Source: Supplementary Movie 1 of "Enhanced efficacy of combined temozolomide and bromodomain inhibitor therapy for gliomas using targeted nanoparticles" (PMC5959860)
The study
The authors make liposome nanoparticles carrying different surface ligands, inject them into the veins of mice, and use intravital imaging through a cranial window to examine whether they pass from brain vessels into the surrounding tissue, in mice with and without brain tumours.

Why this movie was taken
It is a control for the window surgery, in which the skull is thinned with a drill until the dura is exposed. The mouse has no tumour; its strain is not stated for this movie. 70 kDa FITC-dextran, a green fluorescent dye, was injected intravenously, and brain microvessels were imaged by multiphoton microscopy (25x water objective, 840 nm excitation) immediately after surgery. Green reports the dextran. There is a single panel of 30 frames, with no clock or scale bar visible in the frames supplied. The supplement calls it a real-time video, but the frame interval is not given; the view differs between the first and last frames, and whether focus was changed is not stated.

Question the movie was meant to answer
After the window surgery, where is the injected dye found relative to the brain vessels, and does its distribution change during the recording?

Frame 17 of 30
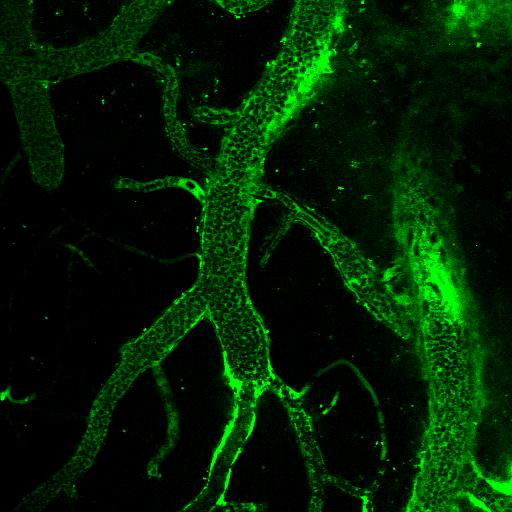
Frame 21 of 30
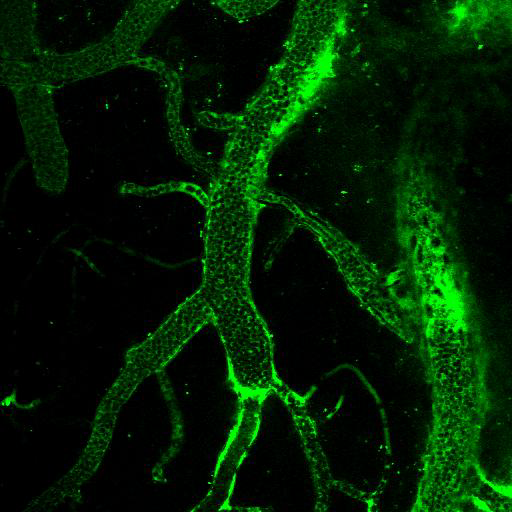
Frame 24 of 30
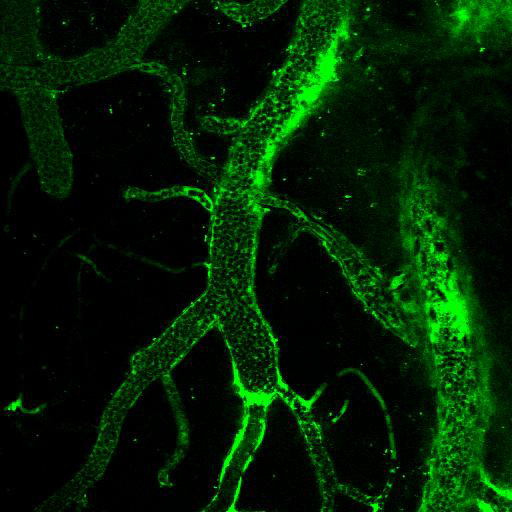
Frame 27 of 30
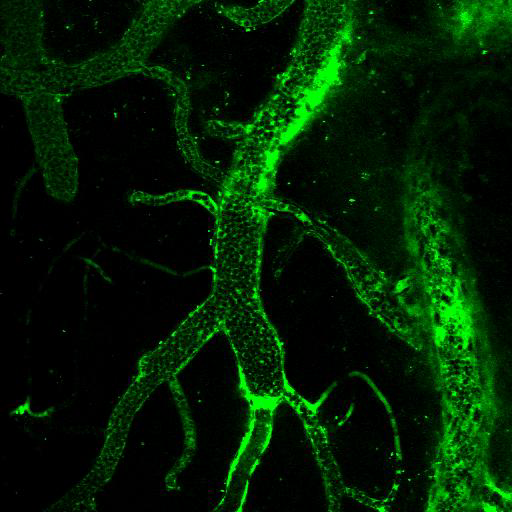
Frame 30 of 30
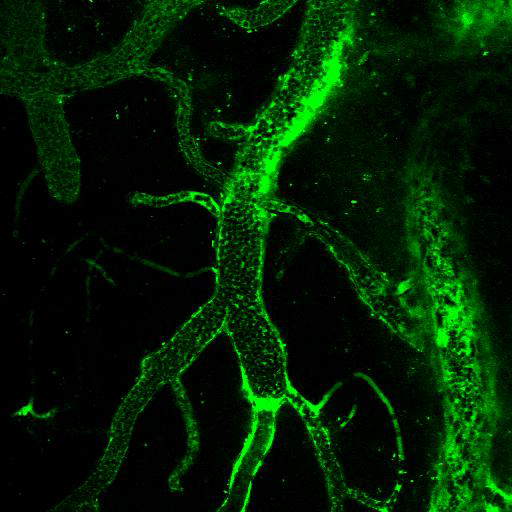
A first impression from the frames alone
Red cells pack above a sharp plasma collar, as if the mouth passes plasma but holds back cells. Seen: two wall patches join into a bright collar around frames 17–18, bordered above by red cells. The plasma mesh above it changes from a fine network to a darker field with isolated bright dots, and the collar then barely changes. Inference: cells may jam or aggregate at the neck while plasma drains past, raising local haematocrit and leaving cell-poor plasma below. A platelet or fibrin plug trapping dextran, settling, or focus at the vessel's roof would also fit.

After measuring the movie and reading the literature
Blood column stalls as a bright collar forms
In one slowing brain-surface vessel, red cells decelerate towards a branch mouth and then creep as one block when a bright band appears there, but a direct count does not show that they pack more tightly.

The first reader saw red cells packing above a bright collar that forms at a branch mouth. The collar and the darkening are there. Packing is not established: the direct test came out against it.

This is one collar in one vessel. The neck signal is 79-97 through frame 15, 169 at frame 18 and clipped from frame 19. The collar then widens from 6 to 14 px, so it is not quite static. Above it, dark pixels rise from 8% at frame 10 to 72% at frame 30.

The main tree is stalling. Early on, cells are replaced between frames. Later the same cells can be followed, and the mid-trunk shift falls from about 11 to 2 px per frame. During frames 11-17 cells slow towards the neck, moving 34 px at row 320 but 14 at row 370, in 5 of 5 lanes across the vessel. From frame 17 all six rows move 10-13 px together, then almost stop. Slowing therefore precedes the collar, and the change to a rigid block falls within a frame or two of its appearance. Neither shows cause.

Would converging cells pack? In a closed tube they should, by about 40%, and plasma signal falls roughly as expected. Yet dark-cell counts are unchanged, 2.31 per 100 px2 before and 2.25 afterwards, while the same measure detects a synthetic 30% compression. Packed cells may lose the plasma outlines that let them be counted, so packing is weakened, not excluded. Two controls also count against it: mid trunk darkens without such a gradient at 5 of 6 rows, and the upper-left vessel shows a gradient near its blind end. Cells leaving the plane are at least as likely.

The dim, smooth lumen below the collar does not show cell-poor plasma. The collar could be a platelet-fibrin plug holding dextran or a plasma gap between separating columns. Bright masses grow on two other walls, but the branch-wall patch shrinks. Focus proxies are steady at collar onset, although focus changed in frames 1-8.

The paper text and the figures and supplement examined do not describe slowing or a collar. The other two movies cannot test it. The nearest opened paper describes bright walls and slow flow in laser thrombosis. What remains new is the timing of the velocity change, in a single case. For readers of the control movie, the practical point is that absence of leakage was recorded while flow in the main tree was nearly stopping.

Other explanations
1. Out-of-plane exit or a plane cutting slower blood near the wall (about 0.45 for the f11-17 gradient). For: density is unchanged; the upper-left control, which ends blindly in the image, also shows a gradient towards its end (21 -> 1 px in f11-17, r 0.5-0.7). Against: the gradient vanishes at f17 with steady focus proxies, so an outlet would have to close then. A gradient is not unique to this neck.
2. Platelet/fibrin plug or injured-wall material retaining dextran forms the collar (about 0.45). For: saturated wall patches join; bright area grows on the upper-trunk wall (6 -> 2019 px) and in the right vein (0 -> 1154, then 555); bright wall fluorescence is described in laser thrombosis. Against: the left branch wall shrinks (555 -> 150 px), the bright counts also change with drift and focus, and nothing is labelled.
3. Plasma gap between two separating columns forms the collar (about 0.35). For: lower edge shifts about 13 px; cells below creep about 1 px/frame. Against: whole-pixel motion and 2-3 px error; contents clipped.
4. Red-cell aggregation, settling or bleaching contributes to the darkening (about 0.5). For: it continues after the column is rigid, without a density rise. Against: does not explain the velocity gradient.
5. Focus or drift alone (about 0.15). Real early and late; proxies steady at collar onset.

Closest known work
NEAREST: PMC9198651 (passages opened): two-photon laser thrombosis of mouse cortical arterioles, with bright fluorescence along the wall, a nonfluorescent mass and reduced flow. Same: bright wall material and slowing. Differs: deliberate injury. Left as new: only the timing, in one vessel, of the change from a sloping to a uniform cell-velocity profile as a band crosses a branch mouth.
PMC8929553 (passages opened): two-photon photothrombosis; stalled cells and platelets mark occlusion. Dextran-only controls did not occlude in 150 s at 720 nm, so dye/light is not an assured cause.
PMC6297136 (passages opened): red cells compacted in contracted clots; here compaction was not shown.
PMC11480766, PMC7571285 (abstract openings only): haematocrit partitioning at bifurcations in flow.
PMC8395146 (abstract opening only): pial microvasospasm and leukocyte plugging after haemorrhage.

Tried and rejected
Packing as a firm conclusion: withdrawn after the density test came out against it. Whole-frame registration was inadequate. First texture run failed on a library argument. Searches of +/-2 and +/-5 px were too narrow, so widened to 14-15 px. Widths at rows 300 and 310 discarded (side structures). Below-collar box includes saturated wall, so not used for density. Left branch displacements were too uneven in f11-17 (4-24 px) to serve as a control; right branch was fairly even (8-12 px). Collar concentration not measurable because clipped.

